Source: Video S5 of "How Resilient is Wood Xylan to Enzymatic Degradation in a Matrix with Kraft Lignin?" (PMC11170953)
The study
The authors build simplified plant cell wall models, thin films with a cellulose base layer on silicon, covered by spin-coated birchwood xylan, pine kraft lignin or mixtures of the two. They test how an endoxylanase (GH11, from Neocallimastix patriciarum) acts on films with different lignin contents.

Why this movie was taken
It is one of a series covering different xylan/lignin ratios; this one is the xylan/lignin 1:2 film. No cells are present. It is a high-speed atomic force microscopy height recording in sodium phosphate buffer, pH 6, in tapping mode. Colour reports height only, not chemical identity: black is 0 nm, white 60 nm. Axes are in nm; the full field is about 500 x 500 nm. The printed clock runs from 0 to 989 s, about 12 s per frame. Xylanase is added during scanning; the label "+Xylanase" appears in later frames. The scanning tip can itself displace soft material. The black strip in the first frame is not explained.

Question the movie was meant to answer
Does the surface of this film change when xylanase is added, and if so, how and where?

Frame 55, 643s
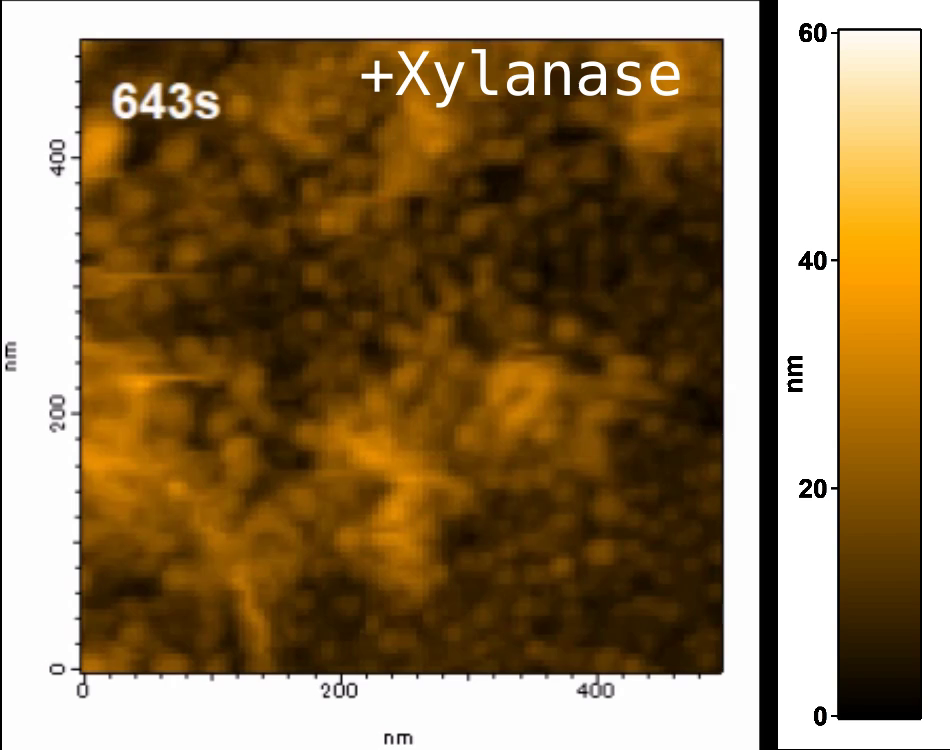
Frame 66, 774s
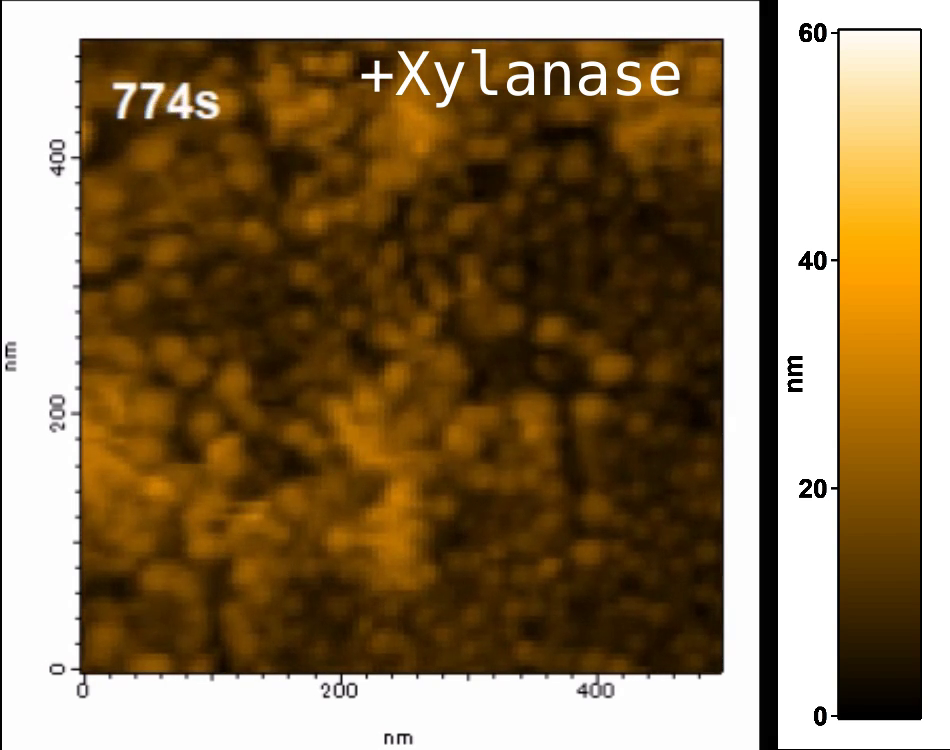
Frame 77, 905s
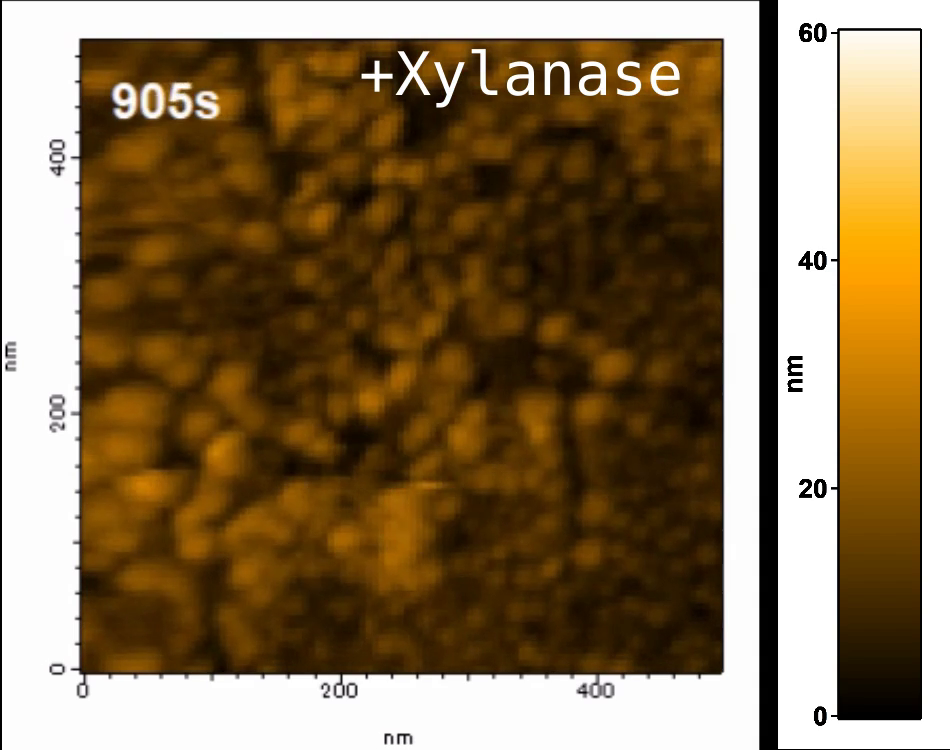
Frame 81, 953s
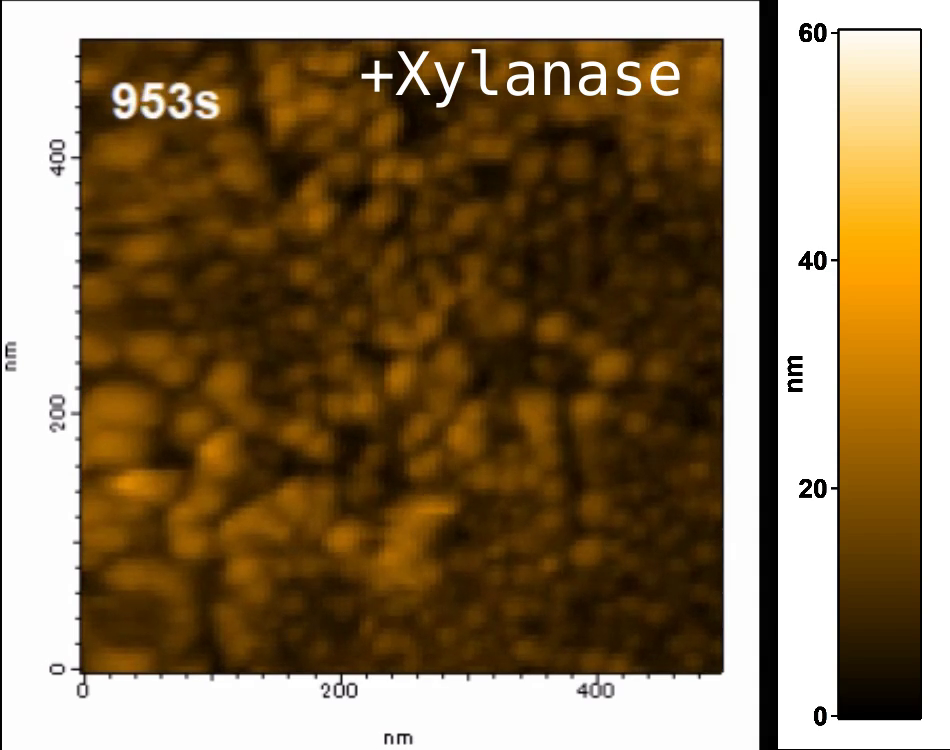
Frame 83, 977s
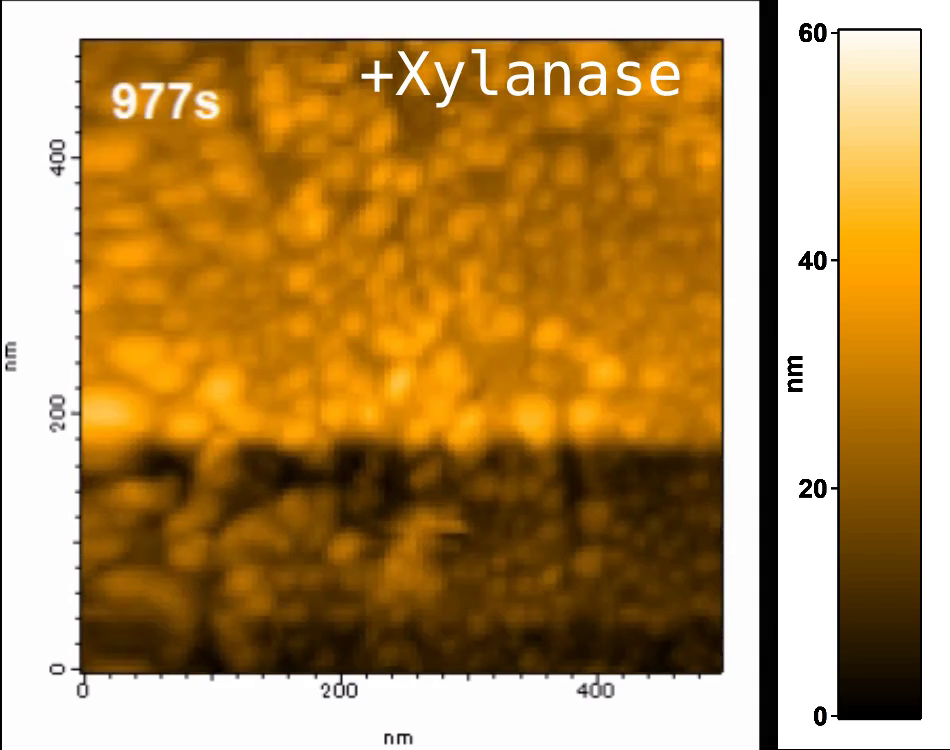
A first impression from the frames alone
Raised strands may be replaced by grooves along the same course. Seen: the lower-left strand is present at 643 s, and by 667 s a groove lies in its place. A nearly straight groove stands beside the right-hand ridge remnant from 703 s and is still recognisable at 989 s after the pattern drifts. Before enzyme, a thin curved arm ran down from the right-hand ridge at roughly this position (274-405 s), so the second groove may be its bed; that match is approximate because the image stretched at 417 s. Inference: strands may be xylan-rich seams set between lignin-rich lumps, so that digestion or removal inverts the relief. Both grooves run across the scan lines, which argues against simple line artefacts.

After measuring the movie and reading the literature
One strand leaves a groove; rule fails
When xylanase is added to this xylan/lignin film, one of two proposed raised strands slides aside and vanishes, leaving a narrow trench along its old course, but across the film trenches lie under former raised features no more often than chance.

The proposed rule, that raised strands become grooves, fails as a general statement. Of 66 late troughs, 4 lie under unusually raised earlier relief, against 3.3 expected by chance, and 25-33 lie on ground that was already unusually low. Neither of the two other blend films shows an excess, although their earliest frames align weakly. Of the two sites named, one holds.

At the lower-left site, a strand about 21 nm high ran along the later groove until about 570 s, its axis within a median 1.2-2.3 nm of it. It then slid about 20 nm to the right over some 80 s, and a trench opened on its left while it was still intact. In its lower part the trench was already near its final depth at 643 s, so it did not wait for the strand to go. Between 655 and 667 s the strand vanished, exposing a raised bank at its displaced position. The height lost at the groove is about 14 nm; banks 15 nm or more away change by up to about 3 nm. This is one event, picked after the fact, and it is the second highest of 66 troughs in prior relief.

The right-hand groove is real and lasts to the end, but it appears in one step, 691 to 703 s, when a covering sheet is lost. A shallow dip was already visible there through the cover from about 490 s. Its match to the thin pre-enzyme arm is not supported: overlap is partial and alignment before 417 s is poor there.

Feedback undershoot is unlikely: some unmatched measures are slightly larger to the right of lumps, but beside matched tall edges the rebound is smaller on the right.

The best reading is uncovering: soft material is stripped from a lumpy layer with gaps. What is seen is height only. That the strand is xylan, that the banks are lignin, and that enzyme rather than tip caused the loss are untested; a rotated scan, a fresh tip, chemical probing and a longer no-enzyme control are missing.

The source paper already reports the general mechanism, cracks left in lignin where xylan had reached cellulose, and warns that scanning helps remove xylan; Figure 4 draws it. What remains new is the time course of a single strand, and the count showing it is not a rule.

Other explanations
1. General seams rule, digestion inverts relief: about 3%. For: the left site, 1 of 2. Against: 4 of 66 troughs with 3.3 expected, positive correlations, 0 of 2 other movies.

2. A xylan-filled seam at the left site only: about 40%, compatible with the best explanation. For: axis match of 1.2-2.3 nm, loss centred on the groove with banks changing up to about 3 nm, Figure 4. Against: chosen after the fact, and its p of 0.008-0.015 is ordinary among 66 troughs. The strand may simply have lain across a gap.

3. Tip ploughing or dragging made the grooves: about 15%. For: the strand swings along the fast axis; the left groove opens as it swings; the authors admit tip removal. Against: the right groove appears in one step at a dip already present, and stays.

4. Feedback undershoot beside tall lumps: about 5%. For: drops are slightly larger to the right of lumps (7.5 against 7.3 nm, frames 70-74), and in frames 78-81 the 98th-percentile dip is larger on the right (9.3 against 8.8 nm). Against: with edges of at least 8 nm, rebound beyond the dip is smaller to the right (2.3 nm, n=151) than to the left (3.9 nm, n=191).

5. Registration or stretch error: low for the left site from frame 38 on, substantial for any pre-enzyme match at the right site.

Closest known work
PMC11170953 (opened, the source paper) is nearest: same film, same mechanism in general form, cracks left in lignin where xylan reached cellulose. New here: only the time course of one strand that slides and vanishes over one groove, and the count showing this is not general.

PMC11898079 (opened in passages): HS-AFM of a GH11 xylanase on xylan assemblies that break down stepwise, possibly tip-assisted. No lignin layer or grooves in the passages read.

PMC7240414 and PMC12783253 (abstracts only): selective loss of one phase from block-copolymer or polymer-blend films; generic analogues.

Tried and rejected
- Field-wide relief inversion: 4 of 66 troughs, 3.3 expected; also checks.
- Right groove as the bed of the thin arm: prior relief unremarkable, overlap partial.
- Right groove under the sheet rim: raw columns suggested this, but in aligned profiles the rim peak is about 8-14 nm to the right.
- Undershoot: mixed in unmatched lumps, against in matched edges.
- One-frame artefact: both grooves persist for more than 20 frames.
- Sensitivity: the trough test does pick up the visible left site.
- My first report said the left banks changed 2 nm or less and treated the 98-99th percentile as strong; both are corrected above.

